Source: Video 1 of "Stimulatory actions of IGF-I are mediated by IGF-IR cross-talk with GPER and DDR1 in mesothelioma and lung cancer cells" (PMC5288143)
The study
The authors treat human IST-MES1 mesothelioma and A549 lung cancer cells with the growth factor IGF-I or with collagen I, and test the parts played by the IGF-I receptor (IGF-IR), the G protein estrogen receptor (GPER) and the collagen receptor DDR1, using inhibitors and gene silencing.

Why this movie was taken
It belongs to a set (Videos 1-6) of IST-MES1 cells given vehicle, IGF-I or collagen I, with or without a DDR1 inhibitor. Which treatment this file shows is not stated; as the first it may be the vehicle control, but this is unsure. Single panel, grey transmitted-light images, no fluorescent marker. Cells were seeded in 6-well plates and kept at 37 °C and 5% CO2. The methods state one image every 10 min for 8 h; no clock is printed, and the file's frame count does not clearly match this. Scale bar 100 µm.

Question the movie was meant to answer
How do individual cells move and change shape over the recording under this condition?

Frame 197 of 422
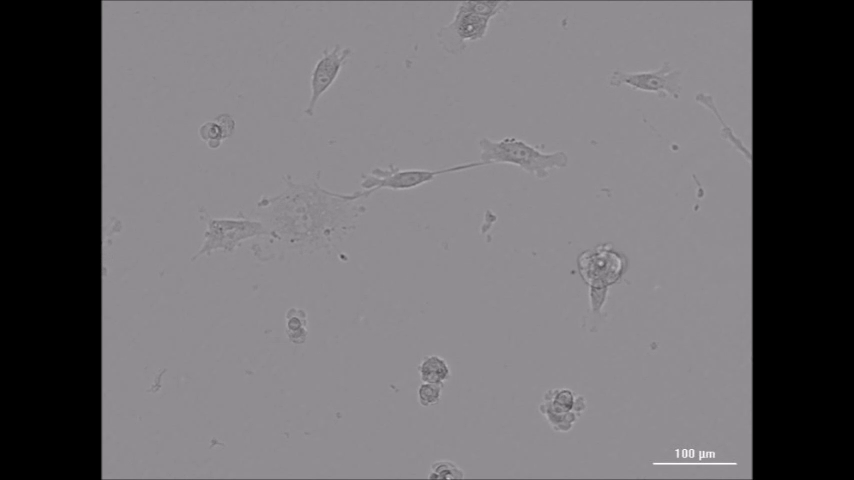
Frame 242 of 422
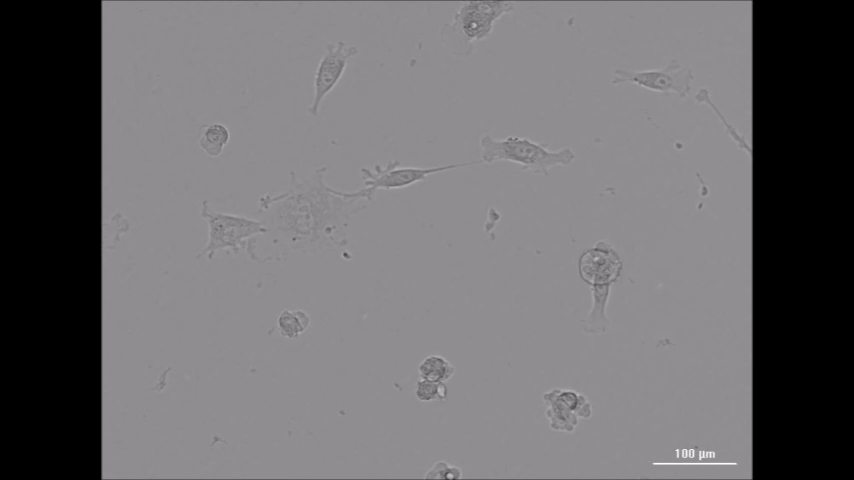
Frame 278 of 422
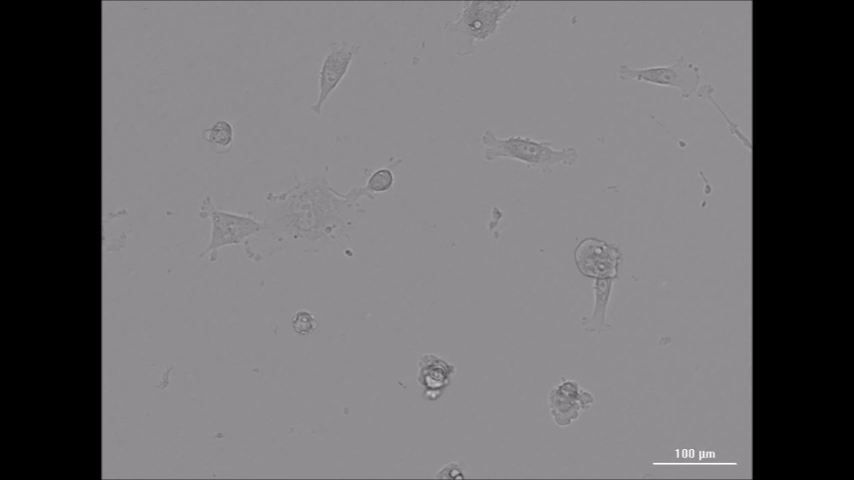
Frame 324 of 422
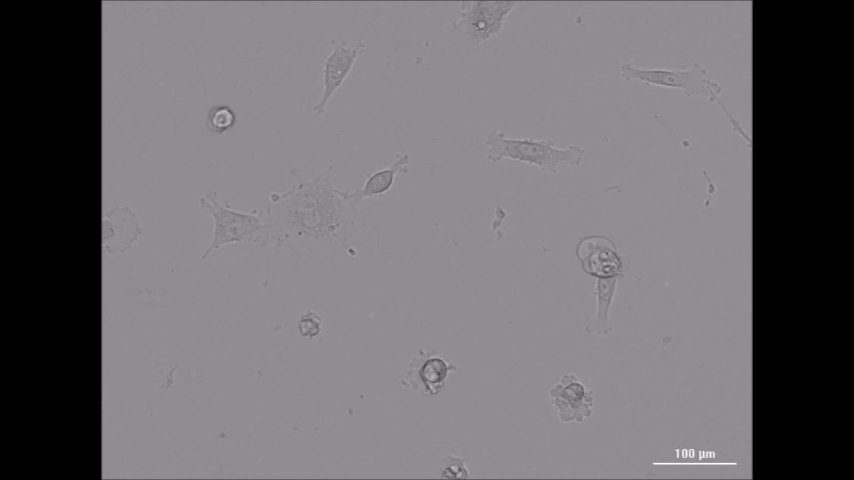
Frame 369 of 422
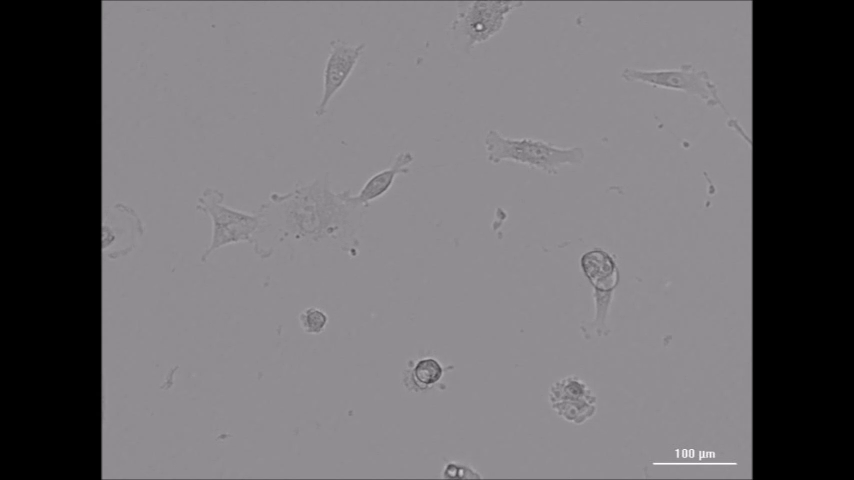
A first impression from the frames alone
Two touching cells become one compact round body, possibly by engulfment. The pair is clearly two bodies through 246. The lower cell becomes brighter and pressed against the upper at 266-287, then shrinks to a crescent below a round body by 324. Later images show one dark-rimmed body with a clear inclusion. Entosis is known in other adherent cells losing matrix attachment, and these cells look weakly attached, so engulfment is plausible. Stacking, death with loss of one cell, or fusion fit too.

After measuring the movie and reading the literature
Two touching cancer cells merge into one body
In an untreated mesothelioma culture, one of two touching cells brightens, shrinks against its rounding neighbour and is gone as a separate cell. This is a single event, and the images cannot tell whether the cell was swallowed, stacked on top, fused or died.

The deciding test, proof that one cell encloses the other, cannot be run on these single-plane transmitted-light images. What follows rests on one event.

Two small, loosely attached mesothelioma cells lie in contact for most of this recording, the vehicle control. I viewed every distinct image from 226 onward, and the first reader's description holds. Until about 254 there are two bodies, the lower about 21 µm across. The lower turns pale and lumpy while the upper rounds to about 24 µm. From 278 the lower is a bright crescent against the upper. It becomes a tail and fades by about 338, leaving one dark-rimmed body. The pair's long axis falls from 67 to 55 µm.

Two details change. A leaf-shaped fragment near the bottom-edge cell, with a thin line running toward the pair, is beside the pair at 238 and lost from view around 271; it may add to the bright material. The upper cell already carried a bright round vacuole at 218-245, so the inclusion at the end cannot be taken as the swallowed neighbour.

Where did the lower cell go? In a wide field, no separate cell-sized body appears beside the pair in 35 of 35 distinct images, by a segmentation that does detect a passing floater elsewhere; small pieces at 302 and 310 leave room for debris loss. The survivor's fitted diameter rises to 26.7 µm, in the direction of uptake but short of the 28.5-29 µm expected for a whole cell, and the total outline does not grow. Uptake of the cell or its dying remains is the leading reading, at about 40%. Because the cell pales first, clearing a dying neighbour is at least as likely as live-cell invasion. Stacking, piecemeal death and fusion remain open.

Repetition is poor. Of three touching pairs followed here, one merges gradually, one loses its round cell in a single step, most simply by floating away, and one stays two cells. None of five other movies, sampled but not searched exhaustively, showed a merger. Timing is unreliable: 148 images do not fit 8 h at 10 min.

The source paper uses the videos only for motility, and Figure 9 does not show this. Entosis with proven enclosure is established in adherent A431 and MCF7 and bronchial cells, and internalised cells are described in a canine mesothelioma. Only the cell line would be new. The observation is sound, the mechanism undecided, the interest modest.

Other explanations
1. Stacking or overlap without enclosure, 25%. For: another cell here is hidden under its neighbour at 61 and clear at 75. Against: the lower cell does not reappear in the 43 distinct images from 319 on.
2. Death with piecemeal loss, 22%. For: paling, lumpiness, shrinkage; small pieces at 302 and 310; a stacked round cell vanishes in one step at 142-144. Against: no cell-sized corpse in 35 images.
3. Fusion, 10%. For: one final outline. Against: the lower cell shrinks as a distinct bright body; nuclei cannot be counted.
4. Focus, drift or splice, under 5%: fixed debris beside the pair stays put and steps elsewhere are modest.

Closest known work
Nearest: PMC5624876 (opened, passages): entosis in adherent A431 and MCF7 at 1.5-2%, with time-lapse of 13 MCF7 cells; the inner cell shrinks and the outer cell rounds up. Same: attached tumour cells, rounded survivor. Differs: enclosure shown by electron microscopy, different cells. All that would be new here is the cell line, and only if enclosure were proven.
PMC5505699 (opened, passages): mitosis-driven entosis in adherent epithelial cells, confocal evidence; no division is seen here.
PMC4631112 (opened, passages): internalised cells in a canine pleural mesothelioma effusion; fixed cytology.
PMC3302868 (opened, passages): nanotubes with moving bulges between mesothelioma cells; relevant to the thread and fragment only.
Not opened: PMC10907354, PMC7563411 (entosis reviews).

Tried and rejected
The automatic bright-inclusion measure missed the vacuole visible by eye at 216-221 and is not used either way. The lower-cell circle fit failed before 214 and after about 259. The first crop of the second pair was misplaced and redone. The second pair was considered as another engulfment and rejected because its round cell vanishes in one step. Volume arithmetic falls short of full uptake and is only suggestive. The wide-field test cannot exclude loss of small debris.

